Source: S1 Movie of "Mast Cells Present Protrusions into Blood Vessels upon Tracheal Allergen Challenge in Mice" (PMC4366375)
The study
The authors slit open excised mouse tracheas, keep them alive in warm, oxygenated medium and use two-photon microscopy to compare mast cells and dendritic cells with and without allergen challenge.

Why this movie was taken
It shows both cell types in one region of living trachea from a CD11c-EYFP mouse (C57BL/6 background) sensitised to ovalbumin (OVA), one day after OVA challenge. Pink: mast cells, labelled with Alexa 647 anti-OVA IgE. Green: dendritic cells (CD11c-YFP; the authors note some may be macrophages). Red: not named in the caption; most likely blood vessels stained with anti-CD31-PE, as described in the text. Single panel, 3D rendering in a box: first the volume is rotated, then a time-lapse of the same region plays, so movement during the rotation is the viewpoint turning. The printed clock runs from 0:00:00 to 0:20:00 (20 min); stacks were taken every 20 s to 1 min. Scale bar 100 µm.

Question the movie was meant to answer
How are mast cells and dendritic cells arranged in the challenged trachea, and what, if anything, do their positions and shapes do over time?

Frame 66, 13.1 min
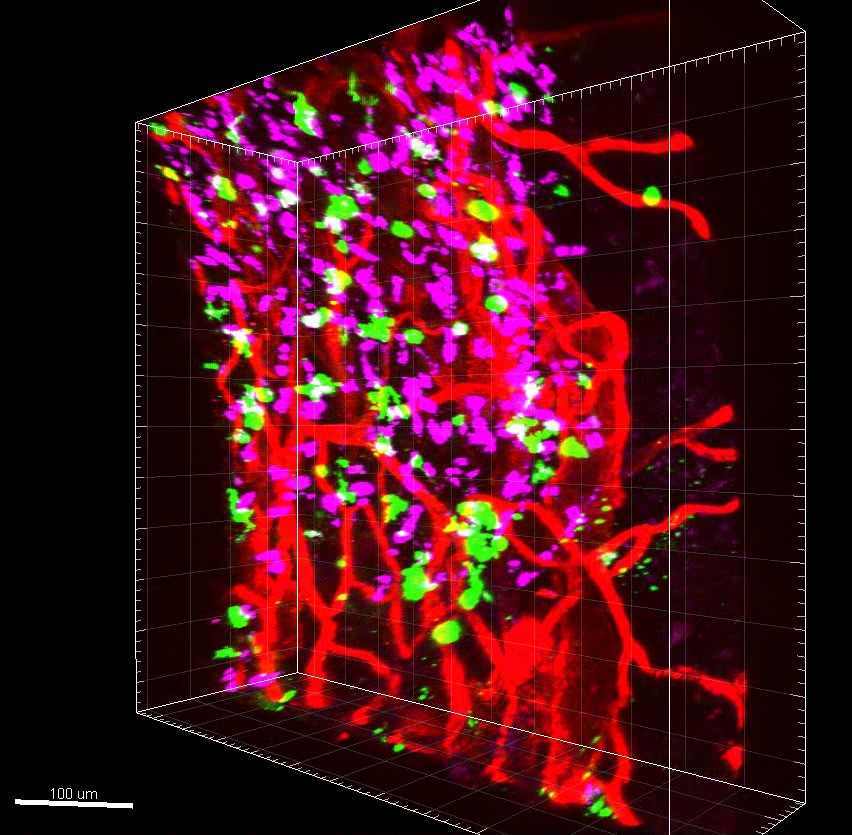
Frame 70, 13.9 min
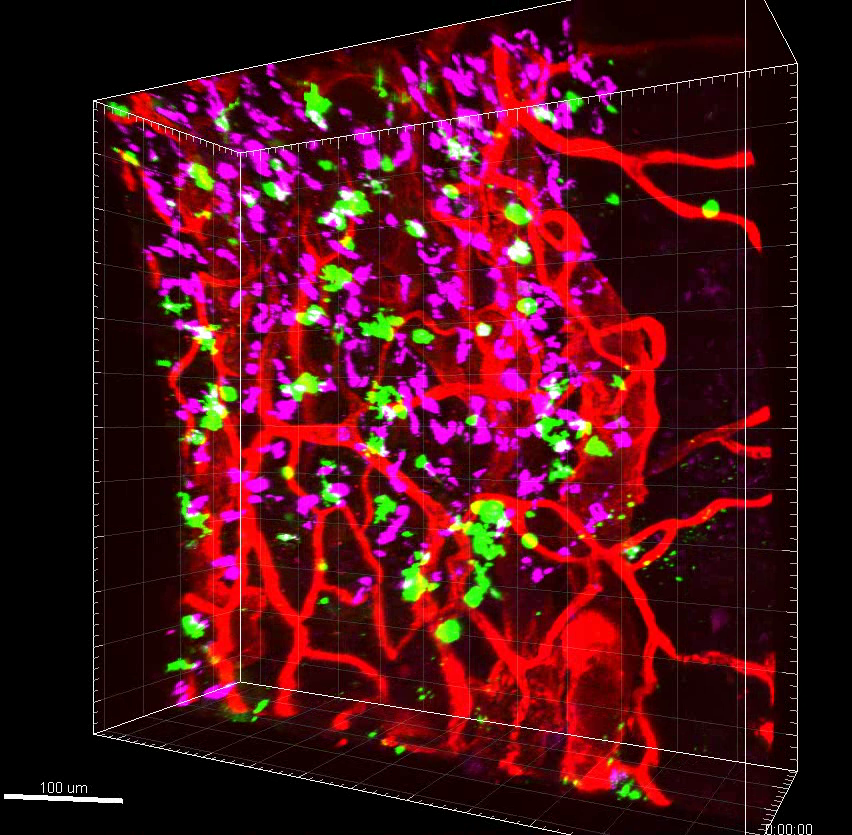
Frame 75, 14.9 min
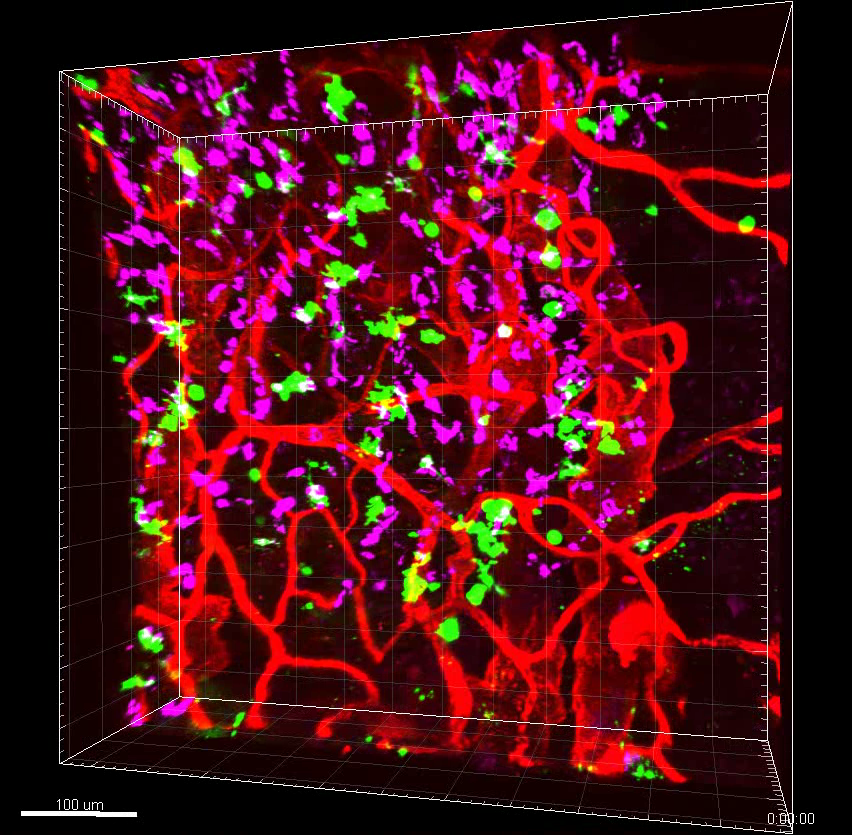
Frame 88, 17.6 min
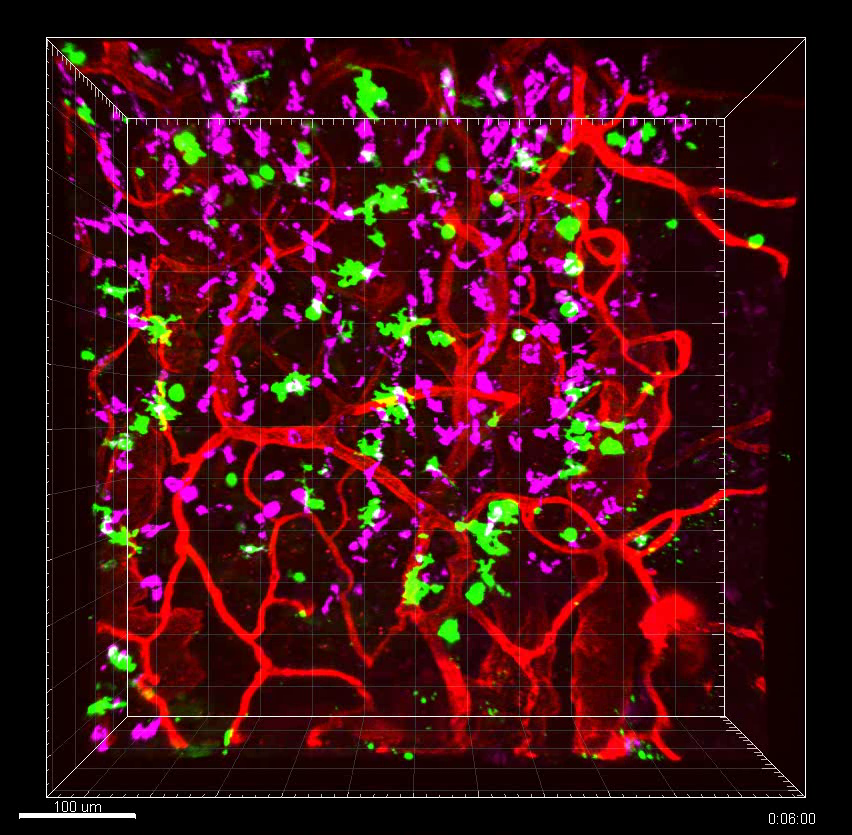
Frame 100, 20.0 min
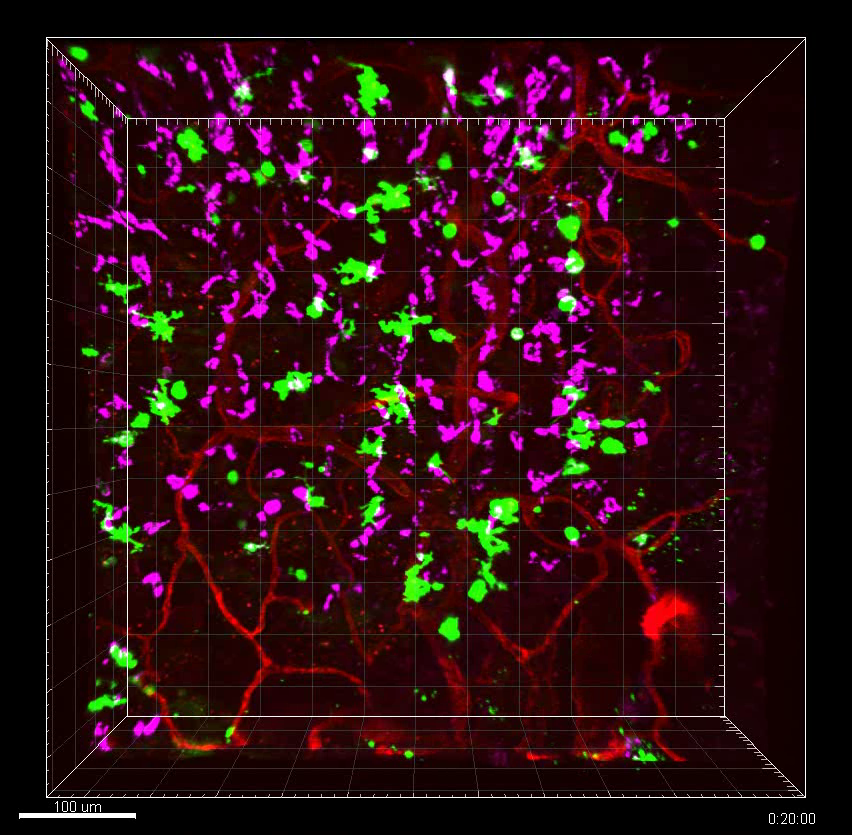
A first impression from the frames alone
Round YFP cell with an IgE-positive core inside a YFP rim that travels with the cell. Seen: the overlap is roughly concentric, an IgE-bright centre inside a YFP rim. It survives both face-on views and persists from clock 0:00 to 0:20. The notes record that it stays with the cell when the cell shifts nearly 5 µm relative to a neighbouring mast cell. Inference: a mast cell behind or in front should have been left behind, so the signal is probably on or in this cell. Options are engulfed mast cell material, internalised IgE, or FcεRI-bound IgE; inflammatory mouse dendritic cells can express FcεRI. This would be a route for IgE or mast cell contents into an antigen-presenting cell. Dead-cell dye uptake and autofluorescence remain open.

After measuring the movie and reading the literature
One round immune cell carries mast-cell dye
In one movie of a mouse windpipe after allergen challenge, 1 of 59 YFP-marked immune cells carries the antibody dye meant for mast cells and keeps it as the view turns and the cell shifts, but whether the dye is inside it, on it, or in a dying cell was not tested.

What could not be tested comes first: no raw sections, viability dye, irrelevant IgE or unstained tissue are available. The cause is therefore inference.

The trachea was bathed in fluorescent anti-OVA IgE to mark mast cells, while CD11c-YFP marks dendritic cells and some macrophages. The first reader picked one round YFP cell that also looks IgE-positive.

The double label holds for that one cell. Of 59 YFP objects, 16 of them round, it alone passes both a time-lapse and a rotation test. It has a well-covered, isolated, concentric IgE patch in 16 of 17 time-lapse frames; no other object exceeds 3. It moves about 4 µm relative to a neighbouring mast cell and the IgE signal goes with it, while five neighbours move the other way in x. Random placement gives such a patch at about 0.2% of positions.

Rotation adds a depth test, with limits. A control YFP cell's overlap slides by more than 7 px as the view turns; the target's stays within about 1.5 px inside its outline. But mast cells crowd 22 of 39 turned frames, and a wider window gives offsets up to 3.5 px. The cleanest turned views, frames 69-71, still show a single matching disc with 0.8-1.2 px offset. Two less regular objects also pass some rotation frames but not the time-lapse.

The claimed core within a rim is not established. YFP is saturated, the IgE edge lies about a pixel inside it, and in some views IgE fills the disc. Engulfment is not shown; surface, cytoplasmic or vesicular signal would fit.

A small round cell without dendrites, in a cut explant stained for an hour, is most simply a dying or sticky cell that kept antibody (about 38%). Yet the other 15 round YFP objects lack the signal. An important rival is that this IgE recognises OVA, which the mice inhaled. Fc-receptor-bound IgE is possible, although mouse DCs reportedly express FcεRI only in severe viral infection. Autofluorescence stays open: the cell's red excess is at the top of the mast-cell range early, though it falls as PE fades and its far-red signal fades as in mast cells (0.78 against 0.77).

The paper does not mention such cells. Figures 2B and 3A show similar white-centred cells, in saline as well as OVA tissue, only as projections. None of the three other movies can test repetition. This is a sound single-cell co-localisation of modest weight. It is a caution that anti-OVA IgE may not mark mast cells alone.

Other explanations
(a) Anti-OVA IgE binding OVA held by the cell, ~20%. For: the antibody recognises OVA and the mice inhaled OVA on three days. Against: live staining should reach mainly surface antigen; a similar white-centred cell is visible in the saline panel of Fig 3A, though those mice were OVA-sensitised and it is a projection. Needs irrelevant-specificity IgE; not available.
(b) Live CD11c cell with Fc-receptor-bound IgE, ~15%. For: mouse airway DCs can express FcεRI in severe viral infection. Against: the same paper says they otherwise do not; 58 of 59 YFP objects here fail.
(c) Mast cell with CD11c-YFP, or two cells closer than the optical resolution, ~10%. Against: a single round outline shared by both colours. Not excluded axially.
(d) Broad autofluorescence, ~10%. For: red minus blue at the top of the mast-cell range at frame 84. Against: this excess falls as CD31-PE fades (31 to 17), and blue fades as in mast cells (0.78 v 0.77). No spectral control.
(e) Engulfed mast-cell material, ~4%: no uptake seen and no core resolved.
(f) Chance projection, ~3%: against it, co-travel, turned views and the 0.2% null.
(g) YFP bleed-through, <1%: green-only pixels have mean blue 15.

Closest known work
Nearest opened: PMC3285694 (passages), human blood DC FcεRI; its introduction says mouse cDC and pDC express FcεRI only in severe viral infection, citing Grayson 2007 and Cheung 2010 on lung DCs (neither opened). Same: IgE receptor on airway DCs. Differs: virus, not OVA; no live trachea; receptor, not dye on one cell. PMC4578520 (passages): IL-33 induces MHC II on cultured mouse mast cells; passages gave no mast-cell CD11c result. PMC3883479 (abstract only): human DC allergen uptake by IgE receptors. PMC2947072 was unavailable; Hammad 2010 remains a lead from memory. Left as new: only one imaged IgE-dye-positive CD11c-YFP cell in live trachea, cause unknown.

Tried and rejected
Chance overlap: disfavoured by turned views, co-travel and a random-position null. Sample drift: rejected, all five measured neighbours move the other way in x. YFP bleed-through: rejected. A population of such cells: not supported, 1 of 59 passes both tests. Core-in-rim geometry: unresolvable because green is clipped. My first draft's claim of concentricity through the wide rotation was narrowed: 22 of 39 rotation frames are crowded and wider-window offsets reach 3.5 px. Autofluorescence was tested by PE-band excess and fading: not rejected.

